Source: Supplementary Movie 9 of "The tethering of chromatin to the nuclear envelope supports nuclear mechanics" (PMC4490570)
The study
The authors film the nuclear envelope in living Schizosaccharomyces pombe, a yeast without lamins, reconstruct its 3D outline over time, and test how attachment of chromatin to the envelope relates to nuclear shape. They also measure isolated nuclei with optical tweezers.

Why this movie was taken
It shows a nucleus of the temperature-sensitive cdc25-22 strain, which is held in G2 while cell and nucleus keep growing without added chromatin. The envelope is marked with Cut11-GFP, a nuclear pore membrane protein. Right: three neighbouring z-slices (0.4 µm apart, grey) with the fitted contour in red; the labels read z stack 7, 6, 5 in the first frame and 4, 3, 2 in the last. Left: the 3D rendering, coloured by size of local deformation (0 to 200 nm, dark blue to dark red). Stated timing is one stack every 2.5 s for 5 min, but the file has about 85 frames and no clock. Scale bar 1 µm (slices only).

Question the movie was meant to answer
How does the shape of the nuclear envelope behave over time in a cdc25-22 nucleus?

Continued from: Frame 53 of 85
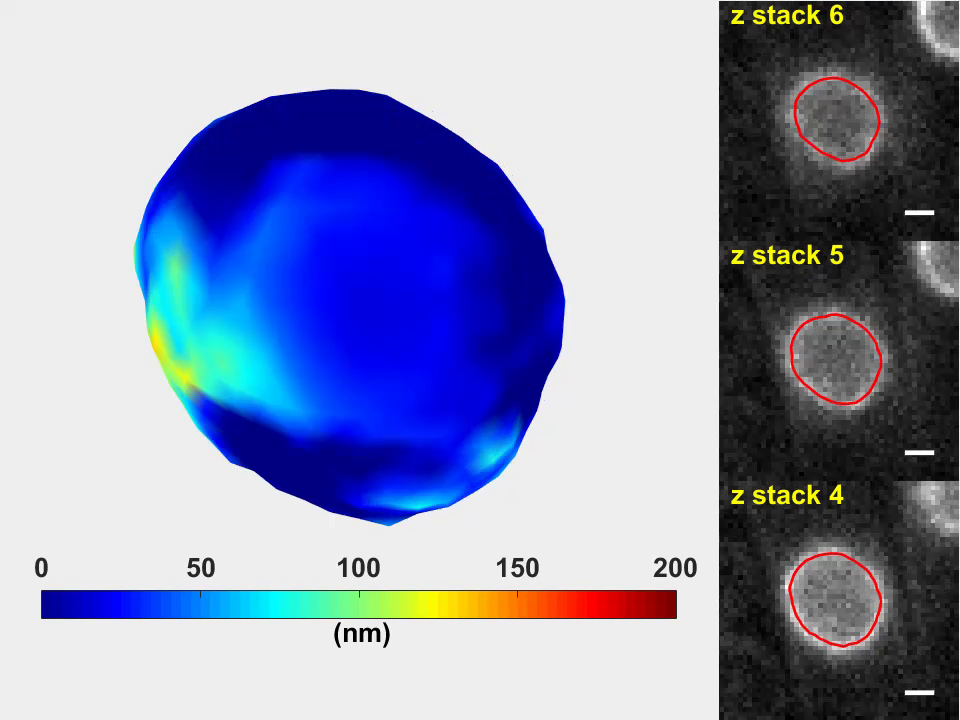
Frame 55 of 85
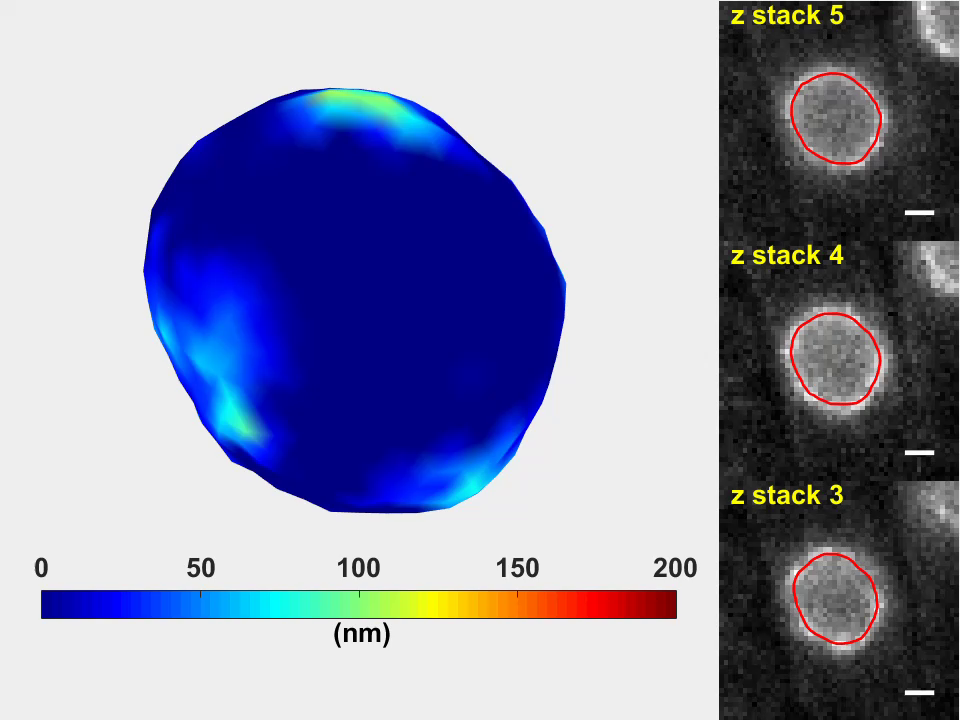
The envelope eases its flank bulge and pushes out again at the upper end, the recurrent site that read near zero two frames ago. Over probably 5 to 7 s, the flank falls from about 125 to 130 nm to about 90 nm, its peak moving toward the lower end, while the upper apex climbs to about 55 nm and then about 105 nm. The lower end stays near 70 to 80 nm.

The flank bulge outlasts the rise across the near face, which is gone by frame 54, so it was probably not all z-fit error. Its gradual decline fits a microtubule bundle sliding or easing off, or slack membrane redistributing between weakly tethered patches, none of it labelled. The upper rise is less secure: matched by label, the contours in slices 4 and 5 barely change there. The displayed planes shift from 6–4 to 5–3, perhaps as the nucleus or focus drifts along z. The Cut11 rim remains closed.

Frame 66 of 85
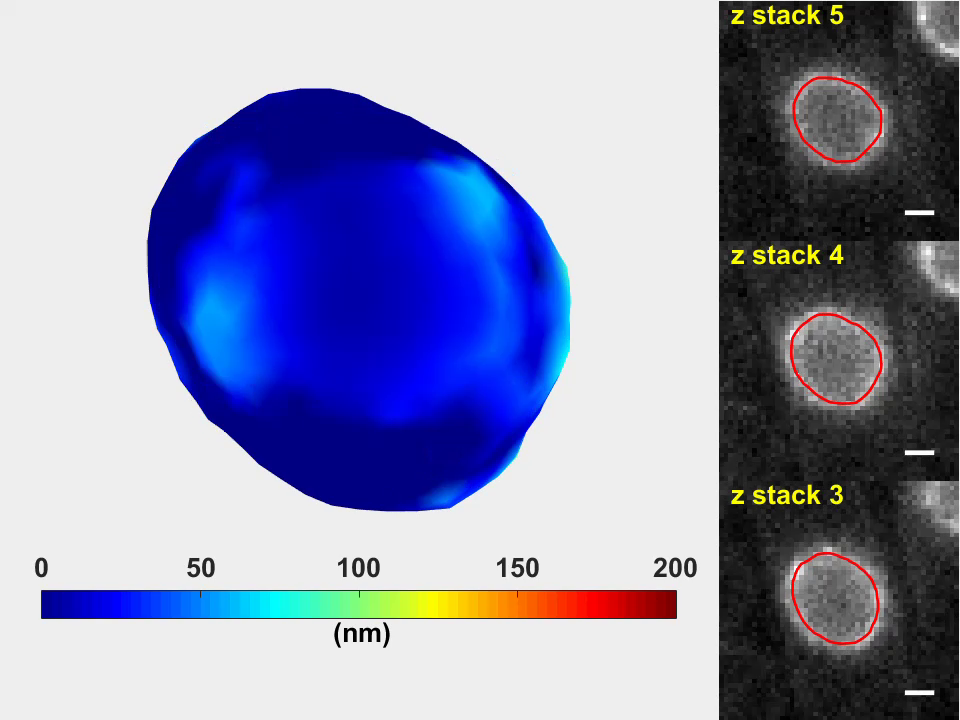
The envelope pulls in its upper-end bulge, then fluctuates more gently, mainly along its two flanks. Over probably 30 to 40 s, the upper apex drops from about 105 nm to near zero by frame 57. The lower-end flank then bulges to about 110 nm in frame 59 and eases to about 75 nm. The opposite flank reaches about 120 nm in frame 62, and both read about 60 to 75 nm at frame 66. The contour in slice 5 is slightly shorter at the upper end, so some retraction there is probably real.

Brief bulging on alternate sides fits changing microtubule pushes on a slack, lamin-free envelope, with membrane tension and chromatin tethers limiting each excursion; neither is labelled. It also weakens the idea of a few fixed compliant sites. Slight whole-nucleus widening could raise both flanks, and the faint near-face ring in frame 66 again suggests z-fit error. The Cut11 rim remains closed.

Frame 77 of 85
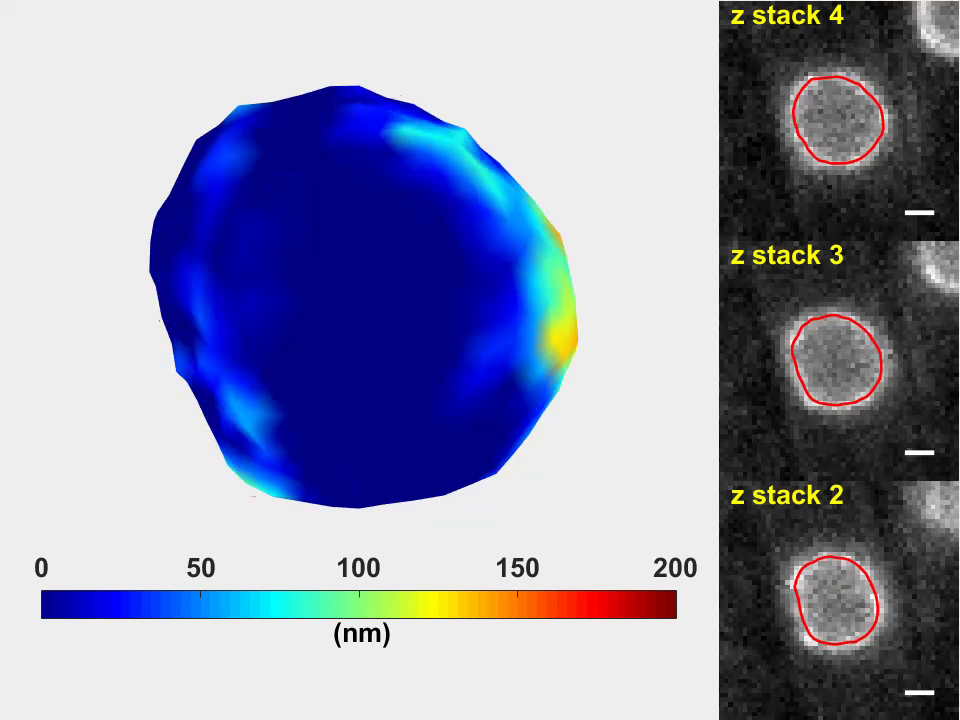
The envelope becomes less elongated along its original long axis while both flanks push outward more strongly, over probably 30 to 40 s. Its best supported bulge is a corner between one flank and the lower end. Measured from the nuclear centre, the contours there move out by about 100 to 160 nm in slices 4 and 3 from frame 66 to frame 72, stay out through frame 76, probably for some 15 to 25 s, and are partly back by frame 77. The rendering agrees: the corner mostly reads about 100 to 155 nm in frames 70 to 76, then eases to about 80 nm. The opposite flank holds about 80 to 115 nm through frame 74, peaks near 180 nm in frame 75 and still reads about 135 nm in frame 77.

A corner that lasts this long in two neighbouring planes fits a sustained microtubule push on slack membrane between chromatin tethers, none of it labelled, although widening of the whole nucleus could also raise both flanks. By contrast, the flank above the corner flashes to about 180 nm in frame 67 only, and frame 75's peak sits on a broad near-face ring, so z-fit error probably inflates both. The planes shift again, to 4–2, suggesting nuclear or focus drift. The Cut11 rim remains closed.

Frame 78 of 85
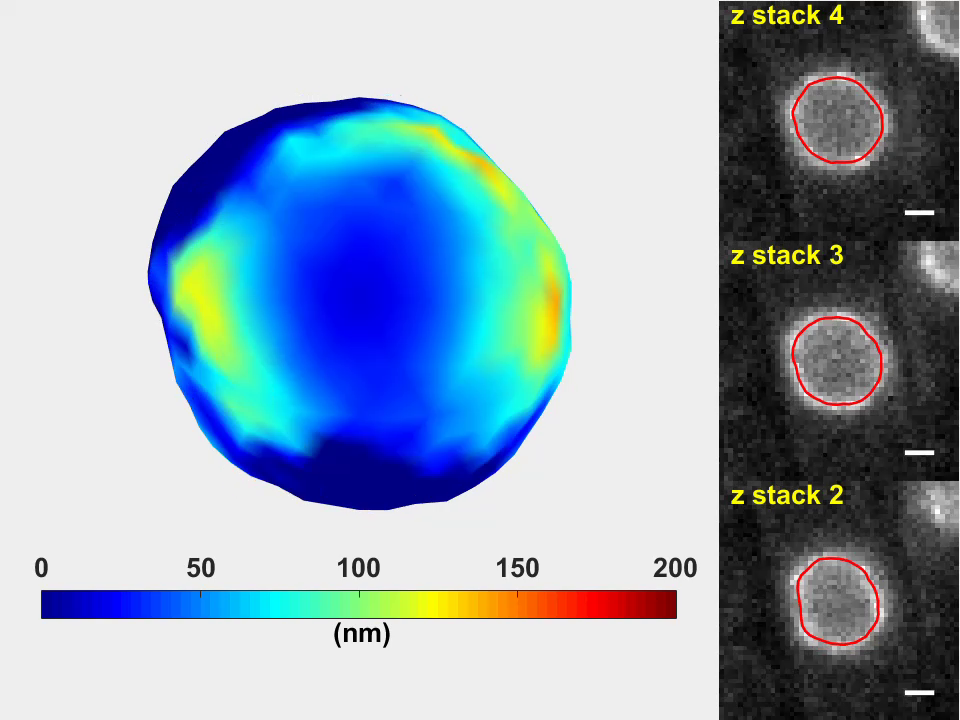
The envelope does not clearly push out anywhere new in this single step, probably 2.5 to 3.5 s. Its one consistent feature is the flank that read about 135 nm, which is still near 145 nm and so continues the longer-lived bulge there. The corner toward the lower end, by contrast, loses most of its roughly 75 nm, and the contours in slices 4 and 3 look slightly rounder there, although slice 2 keeps a corner. Some retraction is plausible, perhaps as a microtubule push eases and membrane tension smooths slack membrane; neither force is labelled.

The larger change, a raised ring around the near face reaching about 120 to 140 nm at several points, is probably mostly z-fit error, like those in frames 40, 50 and 75. It rises almost all the way round at once, while the nuclear outline becomes rounder and the Cut11 rim, still closed, hardly moves.

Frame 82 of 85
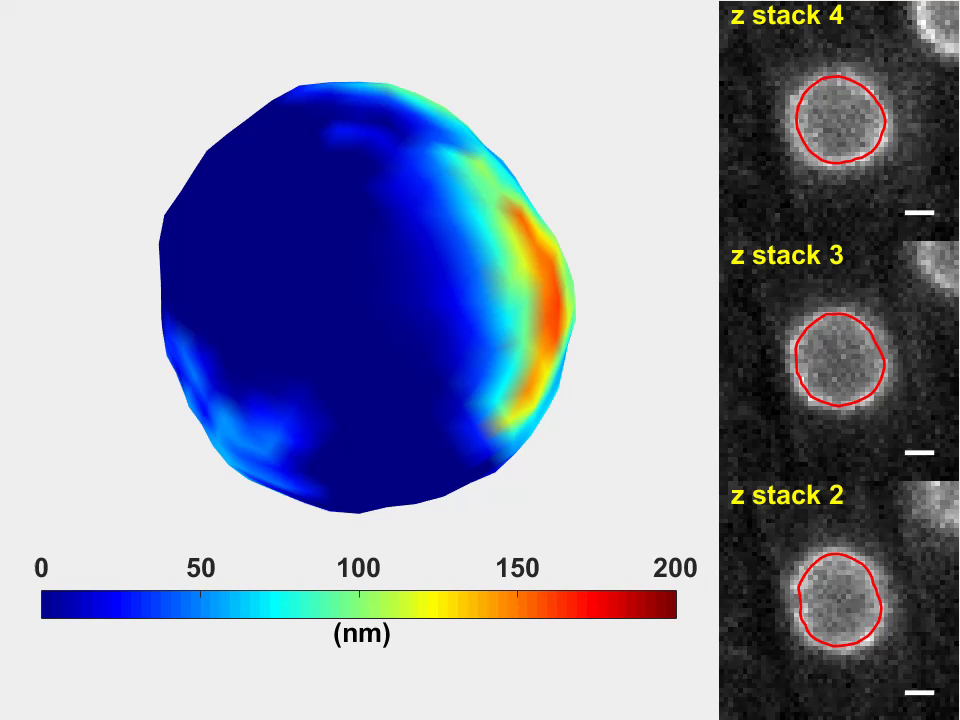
The envelope swaps its main bulge from one flank to the other and back over probably 10 to 14 s, with the two sides now out of step. The long-lived flank reads about 150 nm in frame 79 and 130 nm in frame 80, eases to about 100 nm in frame 81, then reaches about 155 to 160 nm as a broad bulge. The corner near the lower end on the opposite flank pushes out to about 150 nm in frames 80 to 81, then drops to about 55 nm. The frame 78 retraction there was therefore only a brief dip.

The slice 2 contour shows a lower corner in frame 81 that smooths by frame 82, so some local yielding is probably real. Alternating microtubule pushes on slack, loosely tethered membrane could do this, though neither is labelled. The whole nucleus also shifts toward the long-lived flank between frames 81 and 82, but only by about 20 to 30 nm, too little to mimic a swap of about 100 nm. Frame 78's raised ring loses its upper part and centre within one frame, supporting z-fit error there, while the flank bulges outlast it. The Cut11 rim remains closed.

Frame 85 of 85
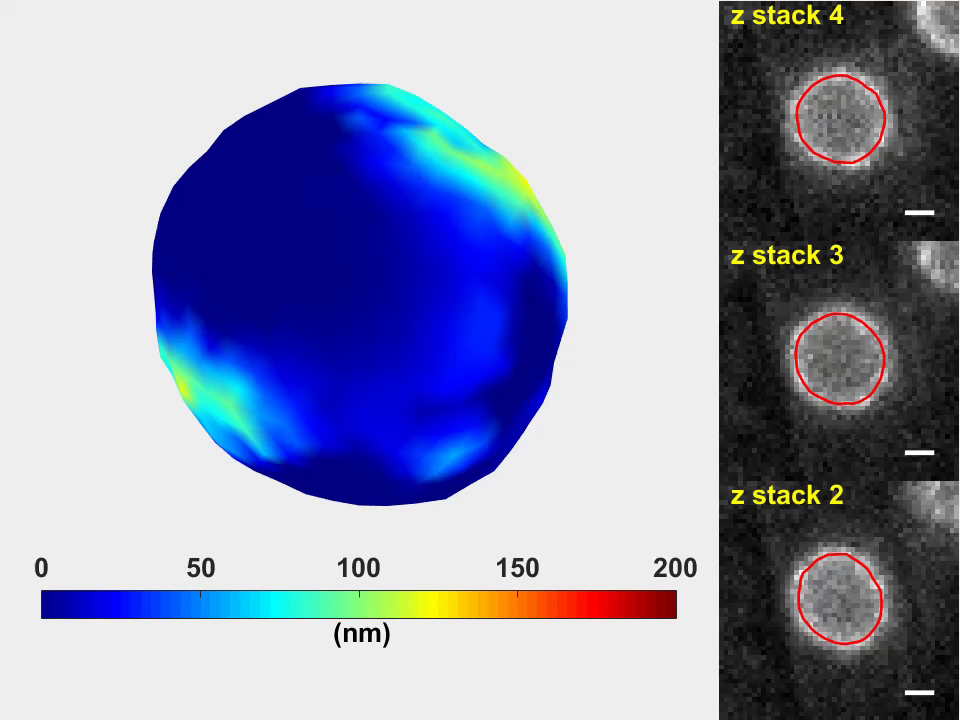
The envelope is still fluctuating as the movie ends. Over probably 7 to 10 s the long-lived flank bulge weakens from about 155 to 160 nm and shifts toward the upper shoulder, which reads about 115 nm in frame 85 while the flank's middle falls below 40 nm. The corner near the lower end jumps to about 150 to 170 nm in frame 83, drops to about 70 nm, then returns to about 110 nm. Both sides bulge together in frame 83, so they do not simply alternate as I suggested.

The shoulder bulge is the better supported of the final two: the contours in slices 4 and 3 move out there by about 50 to 80 nm relative to the nuclear centre, whereas in slice 2 the contour near the corner draws in. The final bulges face each other, so slight elongation along that axis is as plausible as two microtubule pushes on slack membrane. Across the movie, the Cut11 rim stays closed and the early tip never becomes a permanent protrusion, which fits a flexible envelope limited by membrane tension and probably chromatin tethers. This nucleus alone cannot show whether its fluctuations exceed those of wild type.

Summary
Fission yeast has no lamina, so its nuclear envelope must hold its shape through membrane tension, chromatin and the tethers between them. In other work, growing microtubule bundles push on the envelope and tethers limit how far it yields [PMC6829894]. None of these is labelled here. In this G2-held nucleus, the envelope is first egg-shaped, with a Cut11-rich tip that flattens within about 20 to 30 s (frames 1 to 10). Until about 85 to 120 s (frame 34), its bulges recur mainly at the two ends, typically 100 to 160 nm high and lasting from seconds to about 30 s. After a brief calm (frame 41, about 100 to 145 s), bulging favours the flanks, with returns to the upper end in frames 51 and 55, and a corner near the lower end stays pushed out for some 15 to 25 s (frames 70 to 76). Fluctuation continues to the end (3.5 to 5 min, depending on which stated timing holds). Probably, transient pushes deform slack membrane, and tension and tethers limit each excursion. The Cut11 rim stays closed in the slices shown, and the nucleus ends rounder than it began.

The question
The envelope's shape keeps fluctuating: local bulges of roughly 100 to 180 nm appear, shift and subside, and none becomes a permanent protrusion. The movie answers partly. That the shape is changeable is clear, best supported where contours change too (loss of the first tip; frames 50 to 53; the corner of frames 70 to 76). Exact heights and speeds are not: the bulges are about a pixel high, and near-face rings (frames 40, 50, 75, 78) have no matching change in slice size, so they probably reflect z-fit error. In the paper's wild-type movie, the nucleus is smaller (contour about 2.4 against 3.0 µm across), and its highest bulge exceeds 100 nm in 20 of 86 frames, against 58 of 85 here (median about 70 against 110 nm). This suggests stronger fluctuation in the enlarged nucleus, but with one nucleus each and no microtubule-free control it cannot show that enlargement is the cause.

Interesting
1. The nucleus rounds up at nearly constant projected area: its rendered long axis shortens by about 8% while its short axis lengthens by about 9%, so the ratio falls from about 1.25 to 1.07. A sustained pull or push may have ended. I am fairly sure of the rounding and unsure of the cause. The displayed planes shift from 7–5 to 4–2, suggesting focus or nuclear drift. Test: film with focus lock and labelled tubulin, with and without carbendazim (MBC).

2. The envelope's main bulging moves from the ends to the flanks. Rendered height follows how far the contour lies outside the nucleus's own average shape (correlation about 0.6), so slow rounding alone would light up the ends early and the flanks late. Relocated microtubule contacts or weakly tethered patches are therefore not needed to explain it, although they could drive the faster bulges. Confidence in this link is moderate. Test: remeasure heights against a moving average shape, and map what remains against tubulin, a spindle pole body marker and tether proteins such as Heh1 or Ima1.

3. The bright Cut11 spot fades as the first tip is lost, suggesting folded membrane or clustered pores. In other work, Cut11 is recruited to the spindle pole body from prophase to mid anaphase [PMC5981266], so that explanation is less likely in G2. Confidence is low, from one spot. Test: co-image a second nucleoporin, a membrane marker and Sid4.

